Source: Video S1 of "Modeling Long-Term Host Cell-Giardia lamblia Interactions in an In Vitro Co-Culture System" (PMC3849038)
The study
The authors build a culture model of the small intestine on transwell inserts (0.4 µm PET membrane). Human Caco-2 intestinal epithelial cells grow on the upper side and IC-21 mouse macrophages on the underside. Trophozoites (the active, flagellated stage) of the parasite Giardia lamblia, strain WB clone C6, are added on top, and the authors examine the parasites and the host cells over days to weeks.

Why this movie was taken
It documents the assembled model at day 0. The Caco-2/IC-21 co-culture was incubated for 3 days, then 100,000 trophozoites per insert were added in 90% complete DMEM/10% Giardia medium, and the video was taken immediately. Wells were filled to the top with medium and sealed with a round cover-slip. It is a single-panel, live, transmitted-light view; no stain or fluorescent marker is described, so the orange colour is not a reporter. The paper's live still images used a Nikon Eclipse TS100; the microscope for this video is not specified. Focal plane, frame interval, duration and scale are not given.

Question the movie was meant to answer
What do the cells and parasites in the co-culture look like, and what movement is there, just after the parasites are added?

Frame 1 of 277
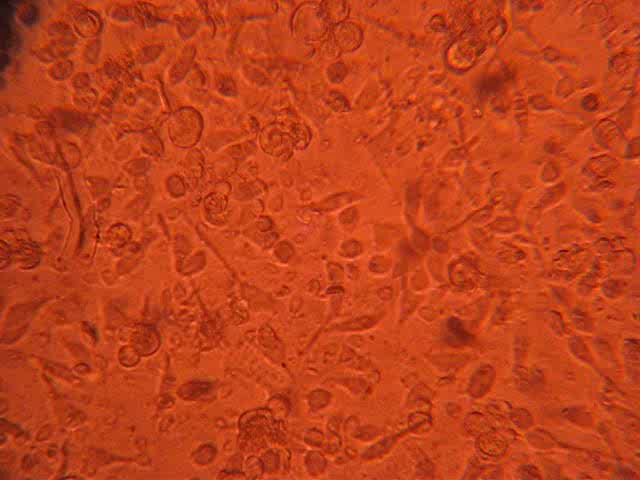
This culture is a simplified gut wall: Caco-2 epithelial cells on the upper face of a porous membrane, IC-21 macrophages on the underside, and Giardia trophozoites newly added above. In the intestine, enterocytes form the barrier, while macrophages beneath it sample and engulf material. Giardia stays in the lumen, swimming with four pairs of flagella and gripping surfaces with its ventral disc. Filling and sealing the wells probably limits oxygen, which this microaerophile tolerates poorly. The movie asks how hosts and parasites look and move at first contact.

At this moment the host cells are a sparse, mixed population rather than a closed epithelial sheet in this focal plane. Spindle-shaped and branched cells extend long processes across open ground, as adherent, spread macrophages can, so many may be IC-21 cells, though shape alone does not prove it. Other cells are round, singly or in grainy clusters; they could be loosely attached, dividing or dying. Caco-2 cells typically need about three weeks to polarize fully, so a mature barrier is not expected after three days. Many small oval or teardrop bodies lie among them, some probably trophozoites, but a still image cannot separate these from small host cells. Flagellar swimming in later frames would.

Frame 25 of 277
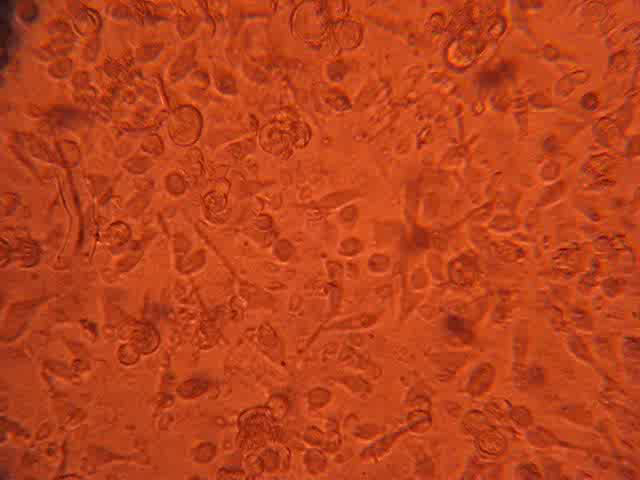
The first sign of parasite activity is appearing: small bodies turn and creep among host cells that hold still. The spindle-shaped and branched cells keep their positions and processes, and even the loose-looking round clusters stay put. Bulk flow of the medium would probably have carried along any unattached cells, so it is an unlikely cause.

One small, refractile body near the upper grainy cells shifts by more than half its own length while it flickers between broad and narrow. Another, by a central spindle cell, changes outline nearly in place. A dark, crescent-like body against the upright process below the centre thins step by step but does not leave. These are probably trophozoites, some swimming slowly and some rolling on the spot, driven by their flagella: a flattened body looks broad face-on and thin edge-on. The flagella themselves are not resolved, and drifting debris could explain some of the changes.

Most of the other oval bodies do not move, so they could be small host cells or trophozoites already attached or resting.

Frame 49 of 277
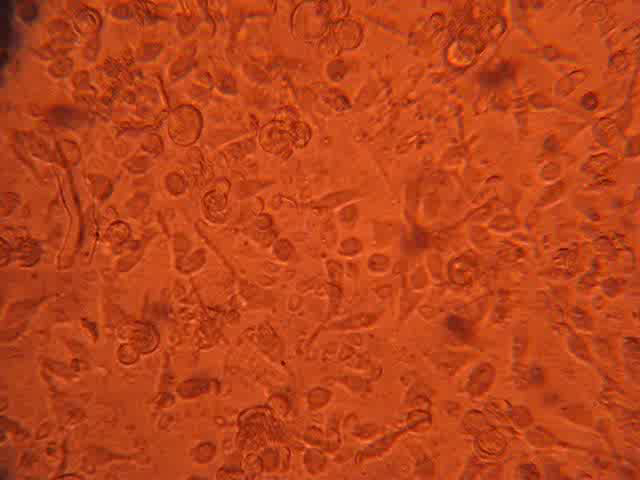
The host cells remain anchored while small bodies keep turning and advancing among them, which supports the earlier reading that some are living trophozoites. In the gap before the near tip of the central spindle cell, one body shows as a loop, then stretches into a curled outline closer to the tip. The refractile body below the upper grainy cells also keeps creeping in the direction it took before. Thin, shifting outlines next to a wedge-shaped cell on the left fade while that cell stays put, and a small body shows up late beside the round cell below it.

These bodies move separately and in different directions, as expected if each parasite swims under its own flagellar beat. They alternate between dark, thin profiles and pale, broad ones, so a body can seem to vanish simply by rolling face-on. Attachment is not shown. A small shift in focus could add to the changed outlines of the round clusters, so those are not evidence of a host response. The spread cells show no clear retraction or engulfment; over so short a stretch, that says little about their later response.

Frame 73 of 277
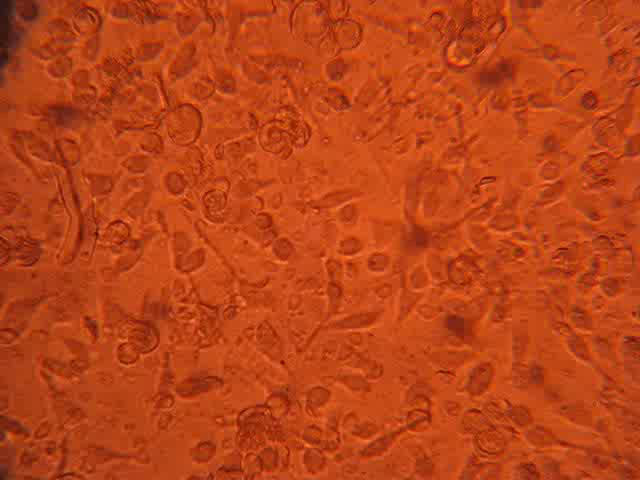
Small motile bodies, probably trophozoites, are travelling slowly through the spaces between anchored host cells, rolling as they go. The curled body in the gap before the central spindle cell has moved up to that cell's near tip, where it shows as a dark sliver by late in the interval, so it was passing along rather than paying a visit. The refractile body below the upper grainy cells has kept one heading since the start and has covered almost two of its own lengths.

Elsewhere, a sliver in the gap between the large, smooth round cell and the neighbouring cluster broadens into a small oval, and a slender crescent shows beside an oval cell in the lower right. A thin, curved body also lies at the tip of a branched cell's process. A flattened trophozoite seen edge-on can look like a crescent, so these shapes fit parasites rolling as they swim; debris could look similar but would not hold its own course.

The spindle and branched cells keep their processes, with no engulfment or retraction visible. The image sharpens abruptly at the end, so new texture in the grainy clusters cannot be read as a cell response.

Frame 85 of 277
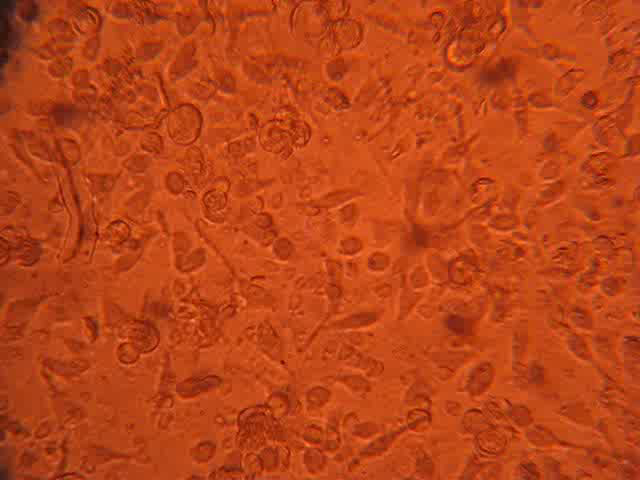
Some of the small motile bodies, probably trophozoites, turn while hardly advancing, while others creep on. In the gap between a dark round cell and the ringed round cell below it, one body goes from a faint sliver to a darker, broader outline and narrows again while staying in the gap. The body at the tip of the branched cell's process also stays, changing from a slender curve to a wider hooked arc. A flattened trophozoite turning from edge-on toward face-on would look like this, so both may be rocking under flagellar beat near a surface. Ventral-disc attachment is possible but not shown.

The crescent by the lower-right oval cell pales to a faint curve in the same spot, which fits the parasite rolling face-on rather than leaving. Near the end of a long, thin process, two slender bodies lie close together and darken in turn. The refractile body on the open ground above the central spindle cell keeps to its course.

The host cells keep their positions and processes, with no visible capture of these bodies.

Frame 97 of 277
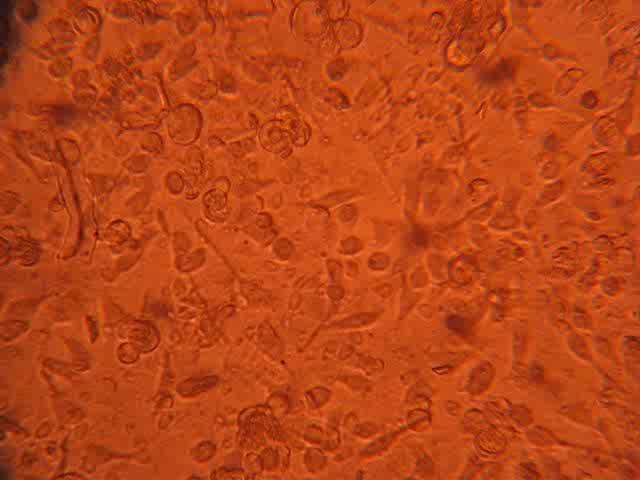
The small motile bodies, probably trophozoites, keep rolling, and what look like brief visits turn out to be parasites changing profile as they creep. On the open ground left of the elongated, dark oval cell, a narrow sliver comes into view, then fades; this body has been working its way across that ground since early in the movie, turning dark each time it rolls edge-on. Beside the lower-right oval cell, the faint curve darkens into a sharp lens in the same spot, so the crescent seen there before is most simply the same parasite.

The body between the dark and ringed round cells and the one at the branched cell's process tip both remain, while another shows as a dark arc under the near end of the central spindle cell. That fits parasites rotating near a surface, but neither the flagella nor disc attachment is visible.

A dark body left of the large paired round cells narrows gradually without moving away, probably turning edge-on far more slowly than its neighbours. Spread host cells keep their processes, with no evident capture; the abrupt final sharpening makes late texture changes unreliable.

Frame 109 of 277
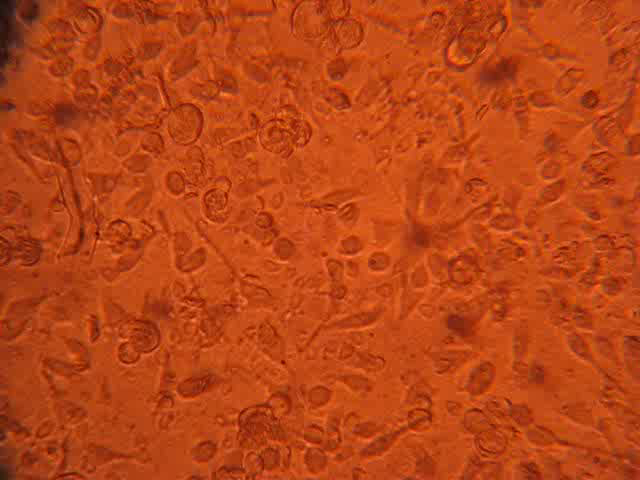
Small motile bodies, probably trophozoites, keep rolling as they move through the gaps between anchored host cells. Beside the large, smooth round cell, one shows as an arc, narrows to a thin oval, and is faint by the end. A flattened trophozoite rolling through face-on and edge-on would do this, and it has crept out of the gap below toward the cell's flank since it was first seen there. A curved outline also builds up gradually beside the ringed round cell nearer the left edge, suggesting another arrival.

Below the central spindle cell, two bodies now lie end to end: one along its near half, the other at the edge of the round cell beneath its outer half. They may be gliding along the host cell, though contact and overlap in projection look the same. The body by the lower-right oval cell pales without moving off, as it did before when it turned.

A dark body comes into view near the far left edge. The image refreshes abruptly at the end, so the timing of late changes is uncertain. Spread host cells neither retract processes nor visibly engulf a parasite; disc attachment remains unproven.

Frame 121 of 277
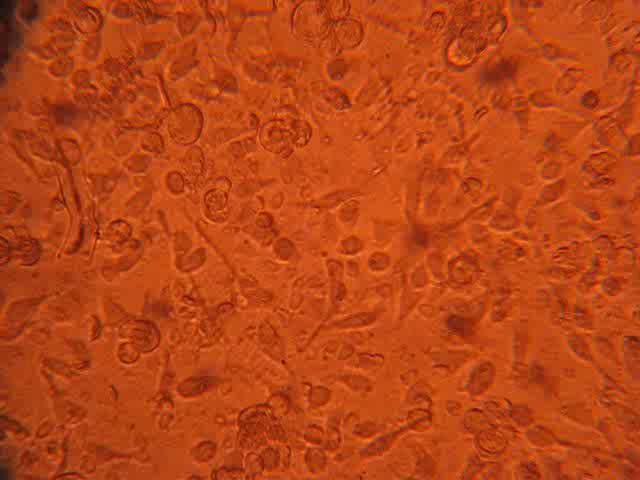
Small motile bodies, probably trophozoites, keep rolling and moving along the anchored host cells, so places are vacated by travel as well as by loss of focus. The pair below the central spindle cell has moved on: one now lies across the upper edge of the round cell beneath that spindle's outer half, and only faint curved outlines remain where it was. The curved outline beside the ringed round cell nearer the left edge slides down past that cell before it pales.

In the gap between the dark round cell and the ringed one below it, a dark sliver briefly reaches toward the ringed cell's edge, then pales. That is contact or overlap in projection, not proof of attachment. A small pointed body against the long curved strand on the left, in place for some time already, does not move. On open ground left of the lower-right oval cell, a wavy crescent is now clear.

The body left of the paired round cells broadens again from its narrow profile while staying in place, strengthening the case for slow rotation. The spread host cells keep their processes and show no evident capture.

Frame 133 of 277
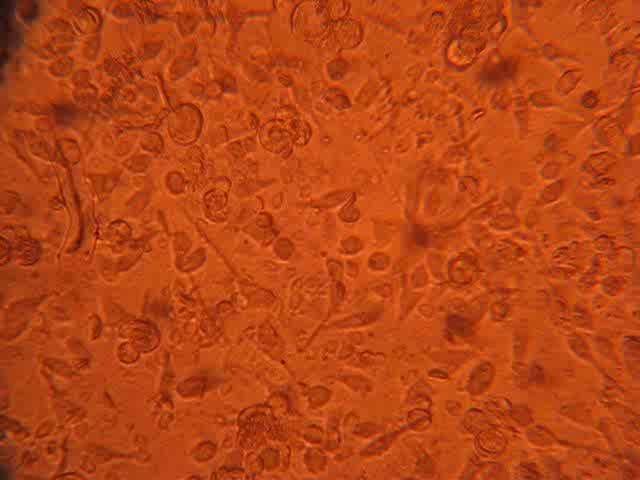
Several small motile bodies, probably trophozoites, are turning on or beside host cells. The clearest lies over the round host cell beneath the central spindle cell's outer half: a dark curved edge builds up step by step until cell and body together look like a teardrop with a hooked tail. The oval here is the anchored round cell, and the hook is probably the parasite that came along the spindle cell, now tilted edge-on across it. The hook is too thick to be a single flagellum, and contact cannot be told from overlap in projection.

The body left of the lower-right oval cell thickens into a narrow lens with a pale centre, again without leaving its spot, which fits a flattened body rolling near a surface. The refractile swimmer from the upper grainy cells is now nearing the spindle cell's outer tip. At the branched cell's tip, the hooked arc begins to lose its dark edge.

Lingering could precede ventral-disc attachment, but continued turning suggests these parasites are not firmly fixed. The spread host cells hold their processes and show no capture. A ringed outline right of the dark, blurred patch marks a body that has been creeping down past it, so it is more likely a parasite than a cell change.

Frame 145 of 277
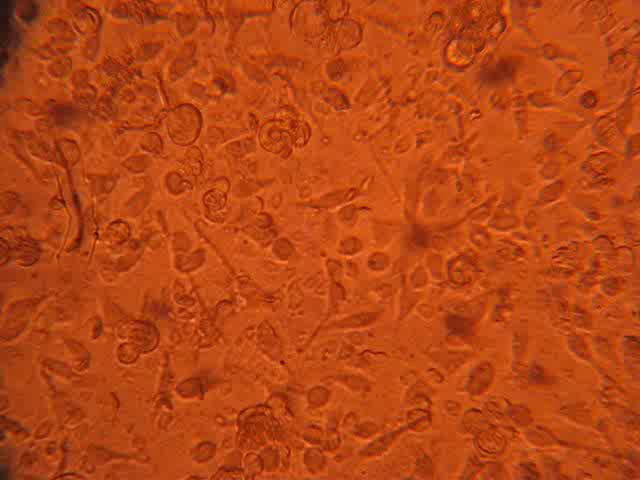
Three motile bodies, probably trophozoites, now converge at the outer end of the central spindle cell, and each arrived by slow travel. The dark hook is gone from the round cell below, and a thin body lies just beyond that cell instead, so the parasite appears to have crossed it. A second overlies the spindle cell's outer tip. The third is the refractile one that has come in a steady line from the upper grainy cells, covering more than four of its own lengths since the start.

This swimmer has flipped between broad and narrow about every nine frames, so it rolls as it advances. Its course runs against that of the pair from the spindle cell's near end; a current would carry all three the same way, so flagellar swimming is the likelier driver.

The body left of the lower-right oval cell turns from a lens to an open curve in place, and the one beside the large, smooth round cell darkens, then pales. At the branched cell's tip, the hooked arc fades out. A dark knob at the edge of the dark round cell shows before the image refreshes, so it is probably an overlying parasite. The spread host cells keep their positions and processes, with no evident capture.

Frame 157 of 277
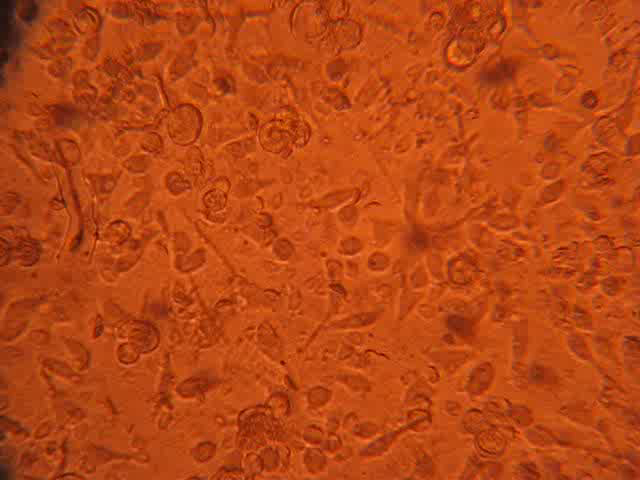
The motile bodies, probably trophozoites, keep passing one another around the anchored host cells. Just beyond the round cell beneath the central spindle cell's outer end, the thin body has moved farther out and shows as a small arc. At the spindle cell's outer tip, the incoming swimmer meets the body already there; their outlines overlap, and which is which can no longer be told.

Below the ringed round cell, the parasite from the gap above shows as a dark sliver along its edge, so it is skirting that cell. Over the neighbouring dark round cell, a pale oval with a dark rim spreads inward from the edge, probably another parasite sliding across it. A dark lens forms against the upright process below the centre, where a body has turned in place since the start.

The hooked arc at the branched cell's process tip is no longer visible, so that long stay was not a fixed host-cell edge; the parasite has turned face-on or moved. In other work, trophozoites skim along a surface before the disc seals (PMC3150270), and these passages could be skimming, though contact is not resolved here. The spread host cells show no retraction or capture; the crisper cluster texture comes with the final image refresh.

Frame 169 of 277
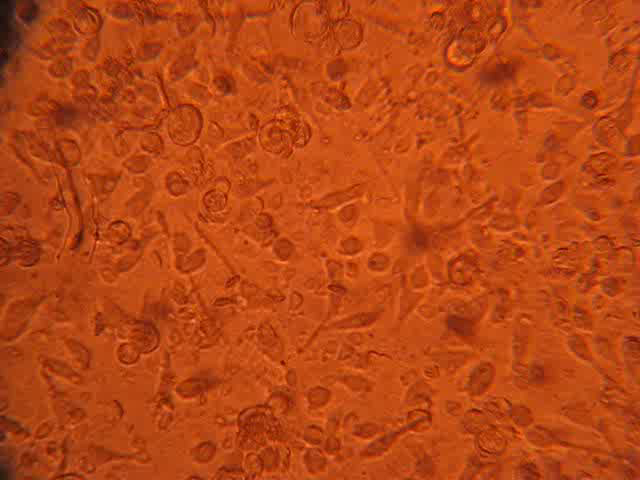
The small motile bodies, probably trophozoites, keep rolling while they move on, and one shows nearly a full sequence of orientations. Beside the large, smooth round cell, a body comes into view as a faint oval, curves, narrows to a dark lens, then broadens into an oval outline again. A rigid, flattened trophozoite rolling from face-on to edge-on and back would do this. Passive debris could tumble too, but neighbouring cells stay still and other bodies head elsewhere, so flagellar beating is the likelier driver.

The thin body beyond the central spindle cell's outer end does not fade from the scene: it darkens, pales and keeps moving out across open ground, advancing more than half its length in this interval. A dark lens appears near the end of the long, thin process; it is probably the parasite that has been drifting toward that process since the start, now edge-on. Another narrow body lies next to it.

The dark lens against the upright process holds its spot. These contrasts suggest two behaviours at once, slow travel with rolling and turning in place, without showing disc attachment. The spread host cells keep their processes and show no capture.

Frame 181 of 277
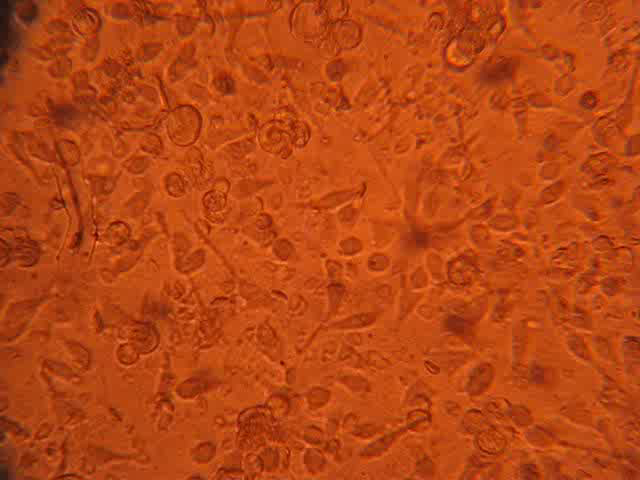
The small motile bodies, probably trophozoites, keep cycling through orientations, and a fading outline again marks a turn rather than a departure. Beside the large, smooth round cell, the body that had broadened into an oval narrows to a thin sliver and then pales to a faint, flat arc. Since it was first seen between this cell and its neighbours it has crept about two body lengths along the smooth cell's flank, darkening and fading as it rolled.

Left of the lower-right oval cell, the parasite that has kept to that spot darkens step by step into a sharp, narrow lens. The body left of the paired round cells narrows again, and a dark hook rebuilds at the central spindle cell's outer tip. The body crossing open ground beyond that tip pales but keeps its heading, and the lens near the end of the long, thin process turns face-on and shifts along toward the heart-shaped cell. Farther right, another crosses open ground in a straight line toward a teardrop-shaped cell.

The fast turners reverse about every 9–12 frames, whereas those that stay put take tens of frames. The spread host cells keep their processes and show no capture.

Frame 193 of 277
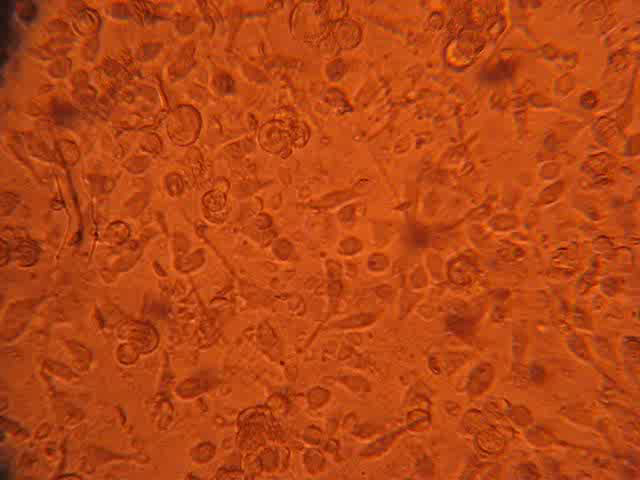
The small motile bodies, probably trophozoites, continue to roll along slow paths between the host cells. At the upper end of the long, thin process, a rounded body appears and darkens; it is probably the parasite that left the gap by the dark round cell and skirted the ringed cell above, now a little farther on. Beside the notched, heart-shaped cell below, a dark, slender body has come down from the direction of the ringed cell nearer the left edge. Both lie near host cells, but contact cannot be told from overlap in projection.

Beside the large, smooth round cell, the faint arc darkens into a narrow lens and thins again, so the parasite there had only rolled out of view. The sharp lens left of the lower-right oval cell broadens into an oval with one dark edge, and the central spindle cell's dark hook gives way to a flatter arc over a pale outline. All fit flattened bodies turning toward face-on, as does the broader body left of the paired round cells.

The body that crossed the open ground beyond the spindle cell reaches the edge of the dark, star-like branched cell. The spread host cells keep their processes and show no capture.

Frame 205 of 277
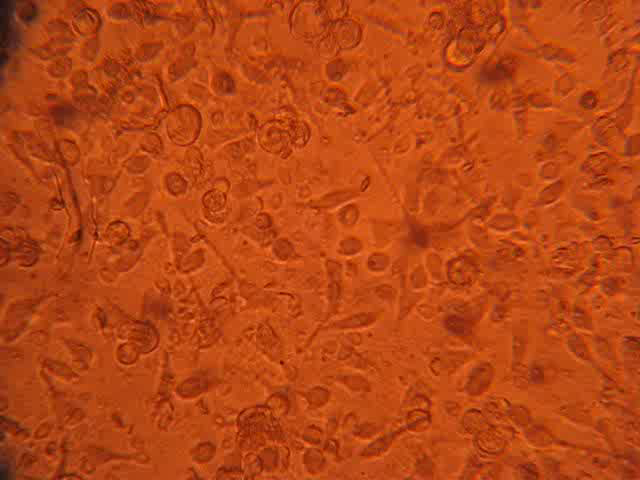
The small motile bodies, probably trophozoites, keep rolling while they creep, and none of the marked ones has clearly left. The slender one beside the notched, heart-shaped cell opens into a pale loop in nearly the same place, so it has turned face-on. At the upper end of the adjacent long, thin process, the rounded body narrows and darkens, then lies as a flat lens closer to the heart-shaped cell. A flattened parasite turning edge-on as it advances would do this.

Beside the large, smooth round cell, the body darkens to a pointed lens, then opens into a pale oval. At the central spindle cell's outer tip, the flat arc passes through a loop to a sharp, steep lens, and the body now sits just clear of the tip. This recurring change between broad and narrow profiles fits flagellar rolling of a rigid body better than a host cell changing shape.

A pointed body at the edge of the dark, star-like branched cell becomes a thin dash and is hard to follow against that cell. It arrived across open ground and was still moving, and the cell's processes show no matching movement, so continued passage is likelier than capture.

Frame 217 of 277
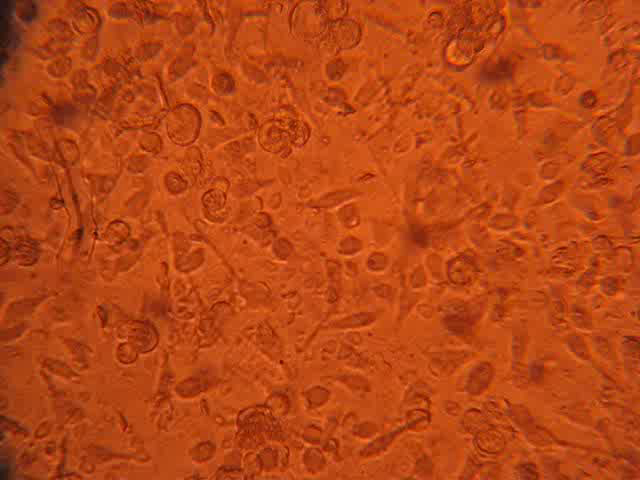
The small motile bodies, probably trophozoites, keep rolling along their paths. Beside the large, smooth round cell, the pale oval darkens into a narrow lens by mid-interval and holds that profile to the end. A flattened parasite rolling edge-on would do this, and the pause shows that it does not turn continuously.

The body from the upper end of the long, thin process shows as a small dark mark, then as a flat sliver over the upper edge of the heart-shaped cell. Beside that cell, the pale loop darkens again into a slender body, so this parasite has stayed through a full change of profile. At the central spindle cell's outer tip, the sharp lens opens into a pale loop, then becomes a flat sliver at the end; the regular alternation of steep, loop and flat marks one parasite rolling rather than a series of visitors.

Over the star-like branched cell, the passing body reappears as a dark dash farther along, which supports passage over the cell. On the right, another swimmer continues straight toward a teardrop-shaped cell.

The spread host cells stay anchored and show no capture. Travel along and across host cells fits exploration near surfaces, but lasting disc attachment remains unproven.

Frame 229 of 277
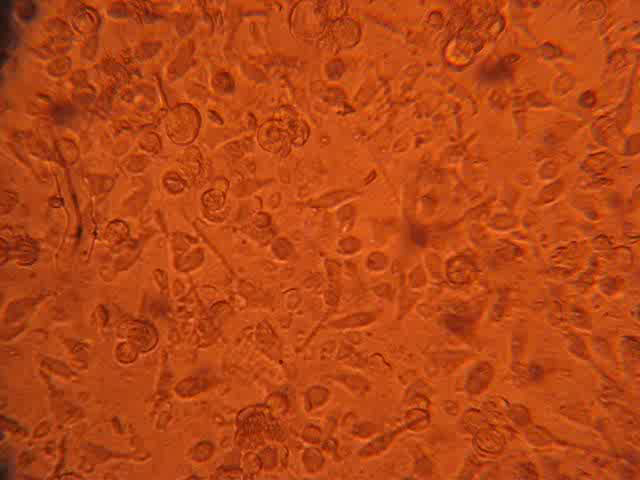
The small motile bodies, probably trophozoites, are turning independently of one another. The slender one beside the heart-shaped cell opens into an oval by mid-interval, and the dark, narrow one left of the paired round cells broadens over the same period. Beside the large, smooth round cell, however, another keeps its sharp lens profile throughout. A focus shift would tend to alter all three together, so separate flagellar rolling is likelier; the parasite that holds still is either pausing or gripping a surface, and its disc cannot be seen.

Over the upper edge of the heart-shaped cell, the small body stands upright, then lies flat again, still present at the end. At the central spindle cell's tip, the flat sliver opens into a loop and then a steep lens, repeating the sequence it has shown before. On open ground left of the lower-right oval cell, a wavy crescent is completed piece by piece, beginning before the final refresh; a similar outline stood there earlier, so a resident body has probably rolled edge-on again.

Over the star-like cell, the passing body shows as a dark arc farther across. The spread host cells keep their processes and show no capture.

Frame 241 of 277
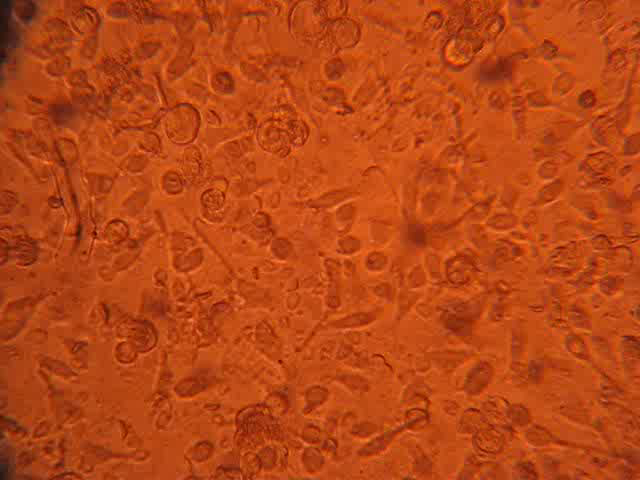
The small motile bodies, probably trophozoites, keep turning out of step with one another, and the one that seemed to pause or grip moves again. Beside the large, smooth round cell it holds its narrow lens profile for most of the interval, then opens into a paler oval at the end, so its stillness was temporary. Left of the paired round cells, another narrows slightly, reversing its last broadening; it has crept about one body length from its starting point while turning far more slowly than the rest.

At the central spindle cell's tip, the steep body opens into a pale loop by mid-interval and flattens into an arc at the end, now standing clear of the cell, so it is moving outward as it rolls. The wavy crescent on open ground keeps almost the same shape; debris is possible there, as is a parasite resting edge-on.

On the right, a ringed outline appears within the teardrop-shaped cell just as the swimmer that was heading toward it arrives, so it is probably a parasite passing over the cell rather than a change inside it. The spread host cells keep their processes and show no capture. Late detail in the grainy clusters comes with image sharpening.

